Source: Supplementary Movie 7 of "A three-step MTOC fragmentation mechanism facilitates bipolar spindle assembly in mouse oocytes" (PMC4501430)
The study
Mouse oocytes lack canonical centrosomes with centrioles; their spindle microtubules are nucleated by acentriolar microtubule-organizing centres (MTOCs). The authors film live oocytes, isolated from ovaries and released from prophase arrest in culture, to study how MTOCs behave while the meiotic spindle assembles, and test the role of motor proteins and of the kinase PLK1.

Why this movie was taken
It shows a single control oocyte (no PLK1 inhibitor), for comparison with oocytes in which PLK1 was inhibited. Green is EGFP-Cep192, marking MTOCs; magenta is mCherry-MAP4, marking microtubules. Chromosomes are not labelled. There is one panel, a confocal z-projection of 25 sections taken every 1.5 µm. The printed clock is h:min from nuclear envelope breakdown (NEBD, time 0), running from -00:50 to 05:00 over 36 frames, which fits one frame per 10 min. No scale bar is visible in the frames seen; the paper gives an imaged field of about 90 µm for a whole oocyte.

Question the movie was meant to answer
In this control oocyte, how do the number, shape and position of the MTOCs change over time, and how is the microtubule array organized alongside them?

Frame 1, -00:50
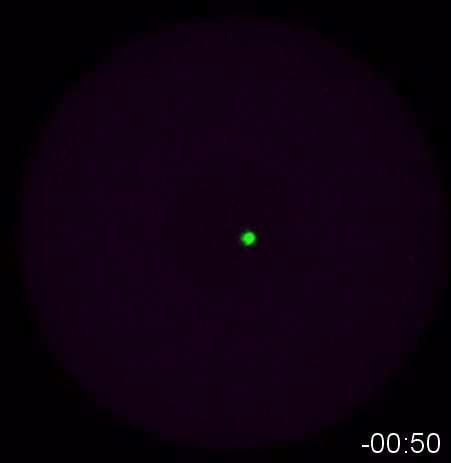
This is a fully grown mouse oocyte 50 minutes before its nuclear envelope breaks down, with its Cep192-marked microtubule-organizing material still gathered in one place. Having no centrioles, the oocyte relies on acentriolar MTOCs: assemblies of pericentriolar proteins in which Cep192 acts as a scaffold and, in other cells, helps recruit the kinases and γ-tubulin complexes that nucleate microtubules. In other mouse oocytes, one to three large MTOCs stretch around the nuclear envelope and fragment at meiotic entry, using dynein and microtubules (PMC6168266); these, together with chromosome-driven nucleation, build a microtubule ball that motors later sort into a bipolar spindle. This cell is the uninhibited control, so PLK1 is presumed active throughout.

Here EGFP-Cep192 forms a single compact, roughly round focus, about 3 µm across by the stated field size, with no other clear foci. It lies over a faint central region poorer in mCherry-MAP4, probably the still-intact nucleus excluding this cytoplasmic protein. The projection cannot show whether the MTOC sits on the envelope, though that is its expected place. MAP4 is otherwise weak and diffuse, without a resolvable aster or spindle. Some MAP4 may overlap the MTOC, suggesting a few short microtubules, but the very bright Cep192 signal makes that uncertain.

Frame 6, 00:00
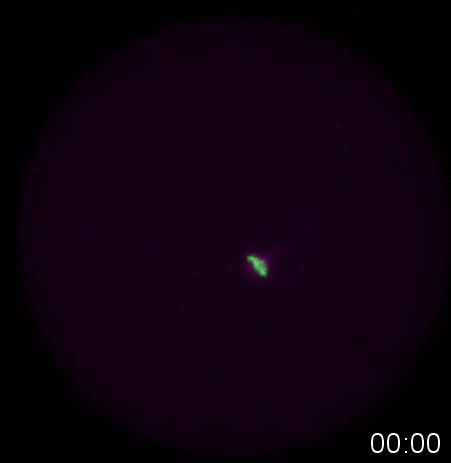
The oocyte has broken down its nuclear envelope, and its one compact MTOC has become a stretched, active microtubule source. Before breakdown the MTOC lengthened from about 3 to 5 µm by -00:20, and MAP4 had begun to collect on it by -00:30, so microtubule growth probably started while the nucleus was still closed. Meanwhile the MAP4-poor nucleus drifted roughly 10 µm off centre, and the MTOC moved further, about 15 µm, from over the nucleus to its rim, supporting the expected perinuclear position. In the last ten minutes the nuclear void filled with MAP4, and the MTOC became a thin, ragged ribbon about 6 µm long inside a brighter MAP4 halo. A very faint haze of extra MAP4 now reaches 10 µm or more from it into the former nuclear space, perhaps the first microtubules there.

Cep192 is still in one connected body: it has stretched but not visibly fragmented, and it never spread around the nucleus as MTOCs usually do in mouse oocytes. Other work implicates PLK1, activated by Aurora A, in MTOC fragmentation (PMC8102010), and dynein with microtubules in stretching MTOCs on the envelope (PMC6168266); this movie tests neither. At breakdown the ribbon moved roughly 13 µm back toward the cell centre, perhaps as the nucleus rotated or collapsed.

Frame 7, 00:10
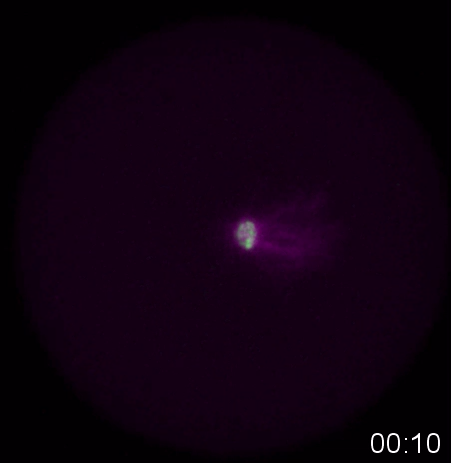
Within ten minutes of breakdown, the oocyte has gone from a faint halo of microtubules to a lopsided array driven from one MTOC. MAP4-marked bundles fan about 15–17 µm from one side of the MTOC, while the other side has only a short halo. Chromosomes are unlabelled, but this side is probably the former nuclear space, where Ran-GTP around chromosomes is known to favour microtubule assembly. Envelope loss would open that space to tubulin and MAPs. Microtubules could therefore be growing from the MTOC, near chromosomes, or both.

The Cep192 ribbon is now a mottled oval about 4 by 6 µm, with bright clumps intermixed with strong MAP4. This suggests the scaffold is loosening into subunits threaded with microtubules, although part of the widening could be a sheet turning to face us. The clumps still hold together, so MTOC material has not yet spread around the array, and there is no sign of two poles.

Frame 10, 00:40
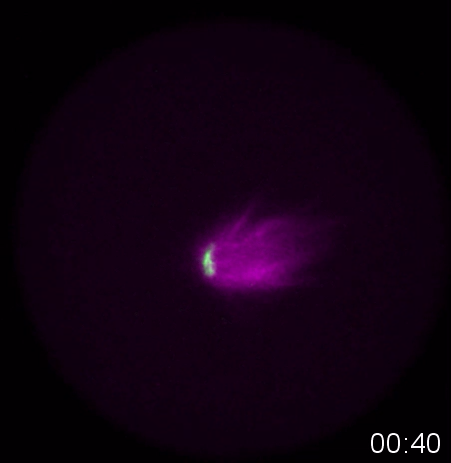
The oocyte is now building microtubules fast, but as a one-ended array rather than a spindle: MAP4 signal rises steadily and the sparse bundles merge into a dense brush about 15 µm wide, with fibres reaching roughly 25 µm from the single MTOC. The densest MAP4 lies about 10 µm from the MTOC rather than against it. This favours assembly around the unlabelled chromosomes in addition to MTOC nucleation, although overlapping MTOC-grown bundles could look the same.

Cep192 caps one end as a thin, curved plate about 2–3 by 6–7 µm. The oval narrowed within ten minutes, so the earlier widening was probably partly a sheet seen face-on, and weaker evidence for loosening. The plate remains in one piece, without a lasting focus at the far end.

The MTOC travels about 9 µm at a steady pace, and from 20 minutes the dense MAP4 region moves with it, suggesting they are mechanically linked. Motors or cytoplasmic actin might drive this; the movie cannot tell.

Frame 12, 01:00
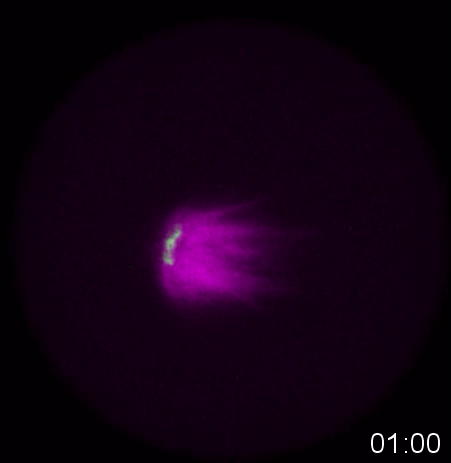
The oocyte is turning its narrow, one-ended brush of microtubules into a broad, dense mass, still with no second MTOC or pole. MAP4 brightens further, and the array widens from about 15 to 20 µm. Its MTOC-side face is now much wider than the roughly 8 µm Cep192 plate. Microtubules flanking the plate are therefore probably not all anchored to it; this strengthens the case for additional assembly near the unlabelled chromosomes, although dim MTOC material or fibres splayed from the plate could also explain them.

The MTOC stays connected but lengthens slightly, and by one hour looks dimmer and beaded, without clearly thinning. The scaffold may be starting to loosen along its length, perhaps pulled by microtubule motors, but no piece has clearly detached.

The MTOC and dense array move together by about 8 µm, faster in the second ten minutes, with long fibres trailing behind. This coherent movement supports mechanical coupling; whether motors or cytoplasmic actin drive it remains unresolved.

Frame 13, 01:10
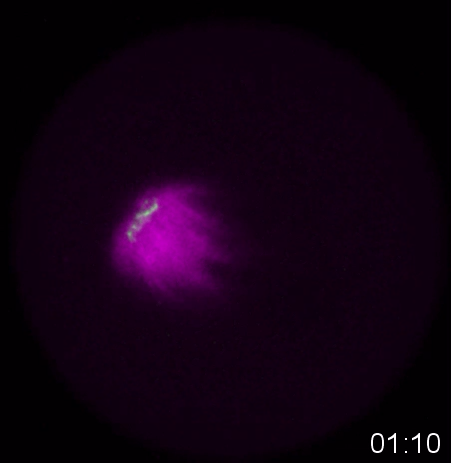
The oocyte is filling out its one-ended brush into a broader, more compact microtubule mass, while its MTOC loosens further. The separate trailing fibres merge into a rounded MAP4 mass roughly 23 µm across, with frayed ends opposite the MTOC. Their reach from the MTOC shortens only slightly, from about 25 to 23 µm, as the mass widens, so the rounding probably comes more from new or bundled microtubules filling the sides than from withdrawal of the fibres. No focused pole has formed on the far side, so the mass is compact but not bipolar.

Cep192 stretches from about 8 to 10 µm and resolves into thin strands and small clumps, with a few specks loosening at one end. This strengthens the case for gradual scaffold loosening, with motors perhaps pulling it apart, but the pieces still form one band.

The whole assembly travels about 8 µm, now toward the cortex, MTOC side leading, and the band turns roughly 20°. Band and microtubules still move together, so they remain coupled; the driving force is unresolved.

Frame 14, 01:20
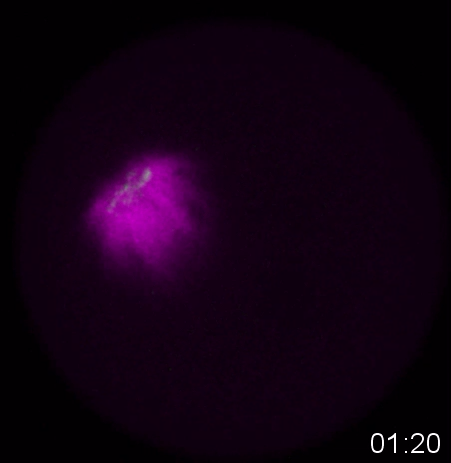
The oocyte is spreading its MTOC into a looser, broader field of small clumps while the microtubule ball stays one-sided. The Cep192 band lengthens from about 10 to 12 µm. Its bright strand gives way to a dimmer mesh with one larger clump at an end, and some specks now lie a few micrometres deeper in the MAP4 mass. Scaffold material is probably being drawn apart along microtubules, with kinesin-5 a likely contributor from other work. The band tilting in the projection, or material moving out of focus, could explain part of the widening and dimming. The clumps still keep to one side, so they have not spread around the ball or sorted to two poles.

The microtubule mass remains about 22 µm across, with a flatter MTOC-side face and a diffuse fringe opposite; growth in its overall size has slowed. Band and ball move together another 6–7 µm toward the cortex, still coupled, with the driving force unresolved.

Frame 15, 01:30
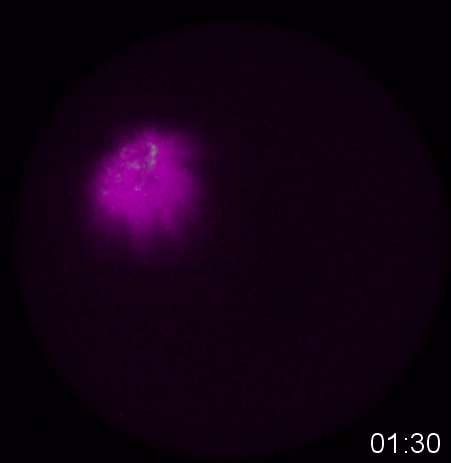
The oocyte is now breaking its MTOC band apart and distributing the pieces over one side of the microtubule ball. The Cep192 band becomes a patchy field about 14 by 7-8 µm: a bright elongated clump remains at one end, a looser curved group still joins it through dimmer material, and several small foci sit apart, some deeper in the MAP4 mass. This is the clearest fragmentation so far, though incomplete. Motors sliding microtubules, probably including kinesin-5, could be drawing the loosened pieces apart. A perforated sheet turning toward us could also produce the extra width.

Microtubules now extend beyond the clumps on the formerly flat face, so the ball is rounder, still about 21–22 µm across and frayed on the far side. The pieces remain on one half, with no second pole. Ball and MTOCs travel together another 5-6 µm, but now mostly along the cortex rather than toward it.

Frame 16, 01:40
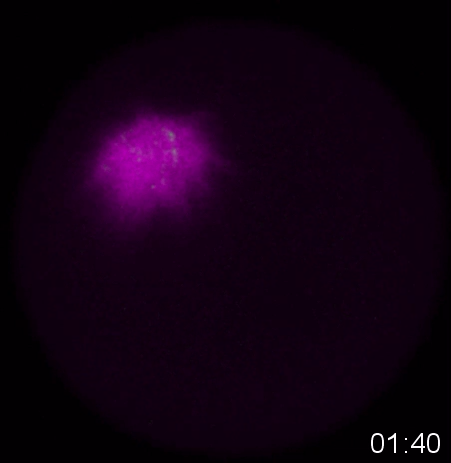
The oocyte has carried MTOC fragmentation further, dividing the former band into roughly ten or more small Cep192 foci scattered through much of the microtubule ball. The large bright clump has become a broken row of foci about 11 µm long, and a looser group lies several micrometres away with MAP4-rich space between them. The field now spans roughly 14 by 11 µm, up from 14 by 7. Gaps between foci make real fragmentation more likely than a turning sheet, although rotation could still add to the apparent spread. Microtubule-sliding motors, probably including kinesin-5, may be dispersing the pieces.

The microtubule mass becomes slightly broader than tall, about 24 by 20 µm, and its trailing fringe shortens. This could be early elongation or merely a changed view: the two loose Cep192 groups do not cap opposite ends, so they are not yet poles. Ball and foci still move together, but more slowly, by about 4–5 µm, mostly along the cortex.

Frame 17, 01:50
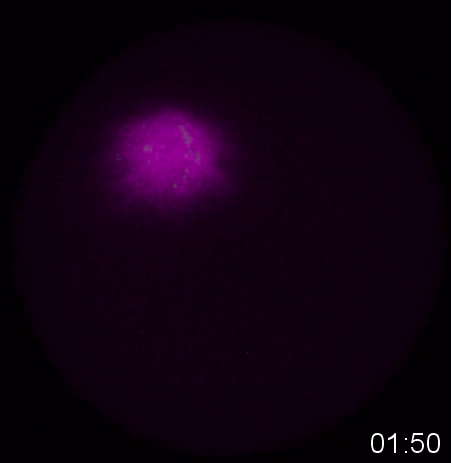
The oocyte now holds its MTOC fragments around a rounder microtubule ball, with the two loose groups drifting slightly apart rather than fragmenting much further. Most Cep192 lies in a broken arc about 12 µm long near one face. On the other side, several small foci give way to one clearer clump and a few faint specks, so some pieces may have clustered, or dimmed from view. The gap between the main clumps grows by 1-2 µm, to about 8 µm, leaving a MAP4-rich centre with few foci. Motors sliding microtubules could be moving fragments outward, but a slight roll would look similar.

MAP4's dense mass narrows to about 21 by 18 µm, so the earlier broadening is partly reversed rather than progressing toward a spindle. MAP4 dims by roughly a fifth and Cep192 more, possibly because part of the ball left the imaged depth, so loss of microtubules or MTOC material is uncertain. Ball and foci travel only about 3–4 µm together along the cortex, still slowing. The groups remain unequal and unfocused, so no bipolar axis is established.

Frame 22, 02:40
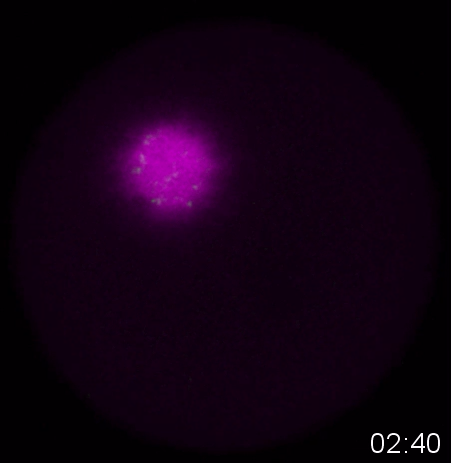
The oocyte finishes dispersing its MTOCs through the microtubule ball, then starts to collect them at its surface. The long Cep192 arc breaks up within ten minutes, and by 02:20 some fifteen small foci are scattered across the ball. By 02:40 the brightest foci sit near the rim, in one group along one side and another about a quarter-turn away, with weaker foci between them. Motors sliding microtubules, probably including kinesin-5, could push MTOCs outward while neighbouring pieces cluster. The projection can hide foci above or below the centre, and rolling could contribute to the abrupt early rearrangement. The groups are not opposite each other, so the ball remains apolar.

MAP4 brightens and its frayed fringe gives way to a compact sphere about 17 µm across, suggesting denser microtubules. The earlier dimming was therefore not lasting loss, and the separation of the two groups at 01:50 was not the start of a stable axis. Travel has nearly stopped: the ball shifts only about 3 µm in 50 minutes, slightly inward.

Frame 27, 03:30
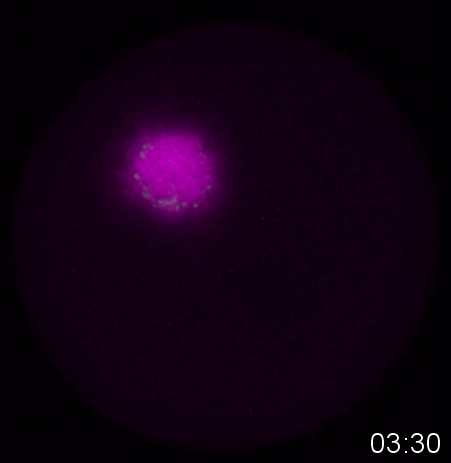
The oocyte is sorting its MTOCs out of the microtubule ball's interior and onto its surface, without yet choosing two poles. Cep192 foci that still crossed the middle at 02:40 gradually thin out, and by 03:20–03:30 nearly all the clear ones lie in a broken arc around more than half the rim. The densest group, about 6 µm long, grows where scattered pieces had been, while the opposite rim holds few foci. Outward sliding of microtubules, probably by kinesin-5, could carry MTOCs to the edge, with dynein-like motors or scaffold adhesion clustering neighbours; this movie tests neither.

If foci covered the whole surface, some clear ones should project over the centre. Only two or three faint ones do, so the MTOCs probably form a partial belt rather than a shell, although foci above or below the imaged depth could be missed. The microtubule ball stays round, about 17 µm across, and nearly stationary. MTOC sorting is therefore progressing before any visible elongation, and the chromosomes' arrangement remains unknown.

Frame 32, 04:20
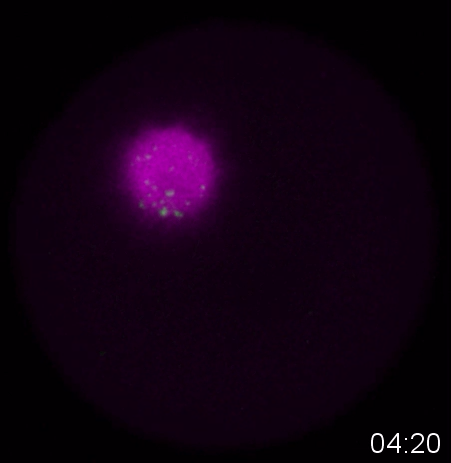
The oocyte is gathering its surface MTOCs more strongly toward one side of the microtubule ball, but still has no matching second pole. The dense Cep192 row loosens within ten to twenty minutes into a rim clump and a neighbouring inner group. These draw together, and by 04:20 they form a few rounder, brighter clumps of about 1.5–2 µm with small satellites. Neighbouring MTOCs are probably coalescing, through minus-end-directed motors or scaffold adhesion. The flanking groups stay small, and one that briefly condensed at 03:40 broke up again, so clustering is reversible away from the favoured side.

The core of the ball stays almost free of foci, but by 04:20 more of them project between core and rim, mostly on the clustered side, as would happen if the partial belt had tilted. The MAP4 mass remains round, about 17–18 µm across, and nearly stationary. The clustered side may be an incipient pole, but nothing clusters opposite it. Foreshortening could hide some elongation along the viewing axis, though rim foci without a strong central cluster argue against a fully end-on bipolar spindle.

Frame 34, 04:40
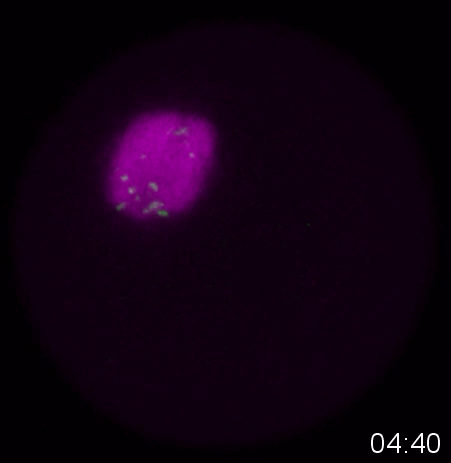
The oocyte is breaking the symmetry of its microtubule ball and beginning to form a bipolar spindle. The MAP4 mass swells by 04:30 to about 21 by 18 µm, already slightly longer along the future spindle axis, then becomes a blunt barrel about 24 by 19 µm, with faint fibres running along that axis. Motors that slide antiparallel microtubules apart, probably kinesin-5, could drive this elongation; in other mouse oocytes KIF11 turns a spherical spindle into a bipolar one (PMC12457643). A spindle rolling into side view could contribute.

The Cep192-rich side becomes one broad, unfocused end holding several separate clumps, which supports the earlier idea of an incipient pole. Near the opposite end, small foci seen at 04:30 give way to a ragged cluster about 3 µm long, the first matching MTOC group, though it still projects several micrometres inside the tip. Fewer foci remain along the flanks, so intermediate MTOCs are probably being sorted toward the ends and merging, though some may have moved out of view.

The poles are very unequal in MTOC material, so elongation here did not wait for balanced or fully gathered MTOCs.

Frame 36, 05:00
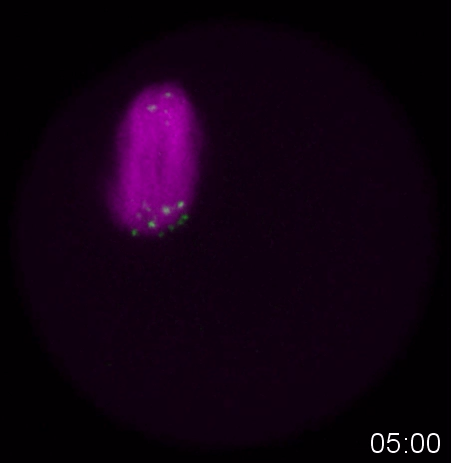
The oocyte now has a clearly bipolar, elongated spindle, with unequal, multi-part poles. The MAP4 barrel lengthens from about 24 to 27 to 29 µm while narrowing from about 19 to 15-16 µm, and lengthwise bundles become distinct. Lengthening with narrowing is what remodelling of one microtubule mass would give, and sustained extension makes real elongation more convincing than at 04:40, although rolling into view may still contribute. Kinesin-5 is the likely sliding motor. The axis also swings by roughly 35° in the projection. With the spindle centre shifting only about 2 µm per interval, the MTOC-poor end swings toward the cortex and the MTOC-rich end toward the cell interior, so this is extension and rotation rather than clear whole-spindle migration.

Flank Cep192 foci dwindle as about ten small clumps occupy a 10 µm-wide band at the MTOC-rich end, consistent with poleward sorting. The opposite cluster is not detectable at 04:50, but two clumps and fainter specks mark that end at 05:00; they were probably outside the imaged depth. Both ends stay blunt and nearly equally wide, the MTOC-poor one only slightly narrower by 05:00, despite the difference in MTOC material. Central dark streaks could be chromosomes or gaps between bundles.

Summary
A mouse oocyte builds its meiotic spindle without centrioles, using MTOCs and probably chromosome-driven microtubule assembly. At -00:50, Cep192 marks one compact MTOC. MAP4 gathers on it from about -00:30 as it stretches and moves with the nucleus away from the cell centre, and by 00:00 it is a ribbon about 6 µm long, still in one piece. It then drives or caps a one-ended microtubule brush (00:10–01:00), while the assembly travels across the central cytoplasm; from 01:00 it heads toward the cortex.

From 01:00 to 01:40 the MTOC loosens into a band and then many foci, as the brush rounds into a ball. The foci scatter through the ball until about 02:20, then move mostly to its rim by 03:30 and coalesce, mainly on one side, by 04:20. Through this time the ball stays without two poles.

Elongation begins around 04:30. The ball becomes a barrel, reaching about 29 µm by 05:00 while narrowing to 15-16 µm, with MTOC clumps at both ends. Motors such as kinesin-5 and dynein, and PLK1-dependent fragmentation, fit this sequence from other work, but this movie tests none of them.

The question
The MTOC goes from one round focus (-00:50) to a ribbon or plate (00:00–01:00), a fragmenting band (01:10–01:30), and roughly fifteen to twenty small foci (02:20). These move from one side of the array, through its interior, to the rim (03:30). They end as about ten clumps at one pole and two plus specks at the other (05:00). Microtubules change from faint halo to brush, ball and bipolar barrel; much of the fragmentation and sorting precedes elongation.

The movie answers the descriptive question clearly for one cell. Exact counts and three-dimensional positions are only partly answered, because the projection merges overlapping foci and the imaged depth may miss some. In the paper's PLK1-inhibited oocyte (Movie 6), Cep192 stays in one compact body throughout, even as an elongated spindle forms, which fits PLK1 being needed for this fragmentation.

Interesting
First, this control skips most of the early MTOC spreading seen in other uninhibited oocytes of the study. In Movies 1 and 2, MTOCs stretch into long ribbons or scatter around the nucleus by breakdown; here the single MTOC reaches only about 6 µm, and fragments after 01:00, near the time of the second fragmentation phase in Movie 2. The difference is clear; its cause is not. Weak envelope pulling by dynein is one guess, since the MTOC also stays compact in Movie 3 when the adaptor BicD2 cannot bind dynein; a stiff scaffold is another. Imaging BicD2 with Cep192 in many oocytes would separate them.

Second, the one-ended array travels over 40 µm along its path, MTOC side first from 00:20 to 01:50, and slows as the MTOC fragments. In Movie 5 the PLK1-inhibited oocyte's one-ended array wanders about four times as far as the control's more symmetric array over 00:10–01:50. Travel may therefore follow from the lopsided shape rather than from PLK1 activity. Confidence is moderate, with so few cells. Acute actin or dynein inhibition, with tracked cytoplasmic particles, would separate pushing, pulling and streaming.

Third, the spindle forms with very unequal Cep192 at its poles, yet the two ends are nearly equally wide. MTOC material led toward the cortex at 01:00–01:20, but the richer pole faces inward at 05:00, so the initial asymmetry may be erased when fragments redistribute, or the ball may roll. Pole shape may depend on motors and crosslinkers more than on MTOC amount. Depth may hide foci, and this is one cell; photoconverting Cep192, tracking chromosomes in 3D, and ablating MTOCs at one pole would test this.

